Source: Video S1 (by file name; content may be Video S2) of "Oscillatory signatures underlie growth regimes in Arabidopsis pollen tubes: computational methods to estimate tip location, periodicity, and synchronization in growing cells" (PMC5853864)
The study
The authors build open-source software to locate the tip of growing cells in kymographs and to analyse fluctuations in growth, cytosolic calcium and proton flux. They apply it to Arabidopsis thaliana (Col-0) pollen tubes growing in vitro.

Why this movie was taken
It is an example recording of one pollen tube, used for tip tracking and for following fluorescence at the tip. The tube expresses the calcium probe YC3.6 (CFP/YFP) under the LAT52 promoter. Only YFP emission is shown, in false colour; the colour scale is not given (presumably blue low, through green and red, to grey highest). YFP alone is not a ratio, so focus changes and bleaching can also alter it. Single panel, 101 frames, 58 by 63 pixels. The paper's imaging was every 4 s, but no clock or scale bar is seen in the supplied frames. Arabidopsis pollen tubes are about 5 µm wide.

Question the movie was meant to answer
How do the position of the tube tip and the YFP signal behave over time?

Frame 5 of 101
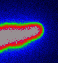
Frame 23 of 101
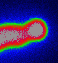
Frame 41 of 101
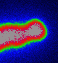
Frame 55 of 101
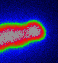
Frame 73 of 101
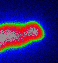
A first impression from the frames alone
Cytosol retreats past the swelling and into length gained by ordinary tip growth. The frames show the probe-filled apex advancing by normal elongation until about frame 5, gaining less than half as much again during swelling, then retreating. It re-crosses its frame 5 position at about frames 73-78 and ends near its frame 2 position. Tip growth is known to extend the wall largely irreversibly. If only the elastically stretched bulb recoiled, the front should stop near the pre-swelling position. The excess therefore favours cytosol leaving wall already built. I infer three candidates: the protoplast detaching from the wall, continued secretion or callose thickening the stalled apical wall inward, or an organelle or vacuole displacing probe. The notes weigh recoil and withdrawal but do not use this argument or consider inward wall building. Tilt or loss of focus remains possible.

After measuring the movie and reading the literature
Stalled pollen tube's contents back up past swelling
In one pollen tube that stopped growing and swelled at its tip, the fluorescent contents slowly drew back about 2 micrometres, past the swelling and into length gained in the last growth burst; the paper itself labels this movie as cytosol retraction and plots the track, and the cause cannot be seen.

The test that would settle the cause, watching the wall or membrane, cannot be run on these data. What follows is one tube.

A pollen tube grows by adding wall at its tip, and that length is normally kept. Here the tube ends a growth burst, swells, stalls, and its fluorescent cytosol backs away. The first reader said it retreats past the swelling into grown length, and that recoil of a stretched bulb alone should not do this.

The retreat is real. All 11 front definitions re-cross the frame-5 position, at frames 72-82, and end near frame 2. The total is about 8.6 pixels, or 1.9 µm at the paper's 0.22 µm pixel. The shank neither moves nor narrows, and no probe is seen in the vacated space. Two details were wrong: swelling added about 0.8 times the length gained in frames 1-5, not less than half, and the flank was already widening by frame 5.

The interpretation is only partly supported. The growing apex is itself turgor-stretched (established knowledge), so recoil may pass the frame-5 position. Against simple recoil, the retreat speeds up, though half of that curvature rests on the last 16 frames. The final outline is also uneven: in 8 of 8 thresholds it is shorter than frame 2 above the axis and longer below it. Uneven wall stiffness could do the same. The apical edge broadens late, from 3.5 to 4.9 pixels, but relative to local brightness it only returns to its frame 1-2 value, so a small tilt remains possible. I favour cytosol leaving built wall at about 0.5, with recoil at about 0.33.

The paper has the core. The movie fits the legend of Video S2, 'cytosol retracting behavior that produces negative growth rate estimates'; the file called S2 carries the S1 trace. Spike timing places the movie as the end of series 6 in Fig. S1, whose tip track falls from about 43.5 to 41.5 µm, a height passed in the last burst. Figures 2-8 add no second case or mechanism. A clear decline is seen in 1 of 6 plotted series, this tube, and in 0 of 1 other movie.

The nearest mechanism in print is ANXUR over-expression, where arrested Arabidopsis tubes thicken the apical wall and grow membrane inward. Poisoned lily tubes also thicken their wall, and hypertonic medium retracts lily cytoplasm, but with slowing. Spontaneous inward wall building is left as an untested idea for this tube. A wall dye with a membrane marker would decide it.

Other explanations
1. Recoil or relaxation of a soft apical wall under falling local or whole-cell turgor. For: the bulb shrinks on top as well as at the apex; the apex is known to be softer than the shank. Against: speed rises rather than levelling off; shank width constant; lower flank stays out. Not excluded, because turgor could itself fall ever faster. About 0.33.
2. Tilt, sinking or defocus of the apex. For: widefield YFP; the absolute apical edge broadens from 3.5 to 4.9 px. Against: the plateau-relative edge is 2.8, equal to frames 1-2; the shank edge is unchanged; the trend is steady from about f26, before the broadening, which appears only after about f90. About 0.10.
3. Vacuole or organelle displacing the probe. Against: no sharp dark body; the apex still brightens with each spike. About 0.05.
4. Threshold shift from fading. Against: local-fraction and gradient fronts retreat too. About 0.01.
5. Whole tube sliding back. Against: shank outline fixed. About 0.01.

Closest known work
Nearest: PMC5853864 (source; passages, Figs 2-8 and Fig. S1 opened): the same tube, with retraction named and plotted. Left as new: only the comparison with the swelling, the uneven outline and the rising speed, in one tube.
Nearest for mechanism: PMC3841104 (passages opened): Arabidopsis tubes over-expressing ANXUR1 stop, the apical wall thickens, and the membrane then grows inward with thick pectic deposits. Same: membrane moves back at an arrested tip. Differs: over-expressor, tunnel-like, never seen in the complemented lines (n>100); here a YC3.6 line in Col-0 with a broad front and no wall image.
PMC3353927 and PMC3830494 (passages opened): hypertonic medium makes lily cytoplasm retract from the tip wall, slowing to a plateau; here it is unprovoked and speeds up.
PMC5371762 (passages opened): KCN-inhibited lily tubes thicken the apical wall; tips swell on recovery.
PMC5853307 (commentary on the source; keyword passages opened): no retraction found.

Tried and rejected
- Fading, saturation or threshold choice as the cause: 11 of 11 front definitions agree.
- Stage drift or tube sliding: shank outline fixed.
- Global defocus: shank edge unchanged; local apical broadening found but mostly removed by plateau normalisation.
- My earlier statement that the apex edge does not broaden at all: wrong in absolute levels, corrected.
- Acceleration as an effect of the last frames only: still present to f85, but halved.
- Leftover probe ahead of the front: none seen.
- Link of single Ca spikes to front steps: the correlation changes sign with front definition, not usable.
- Repeat in the other movie: none that can be judged.
- Ten literature searches (among others) gave only the papers named above as relevant; I count nine in my log. They match titles and abstracts only.

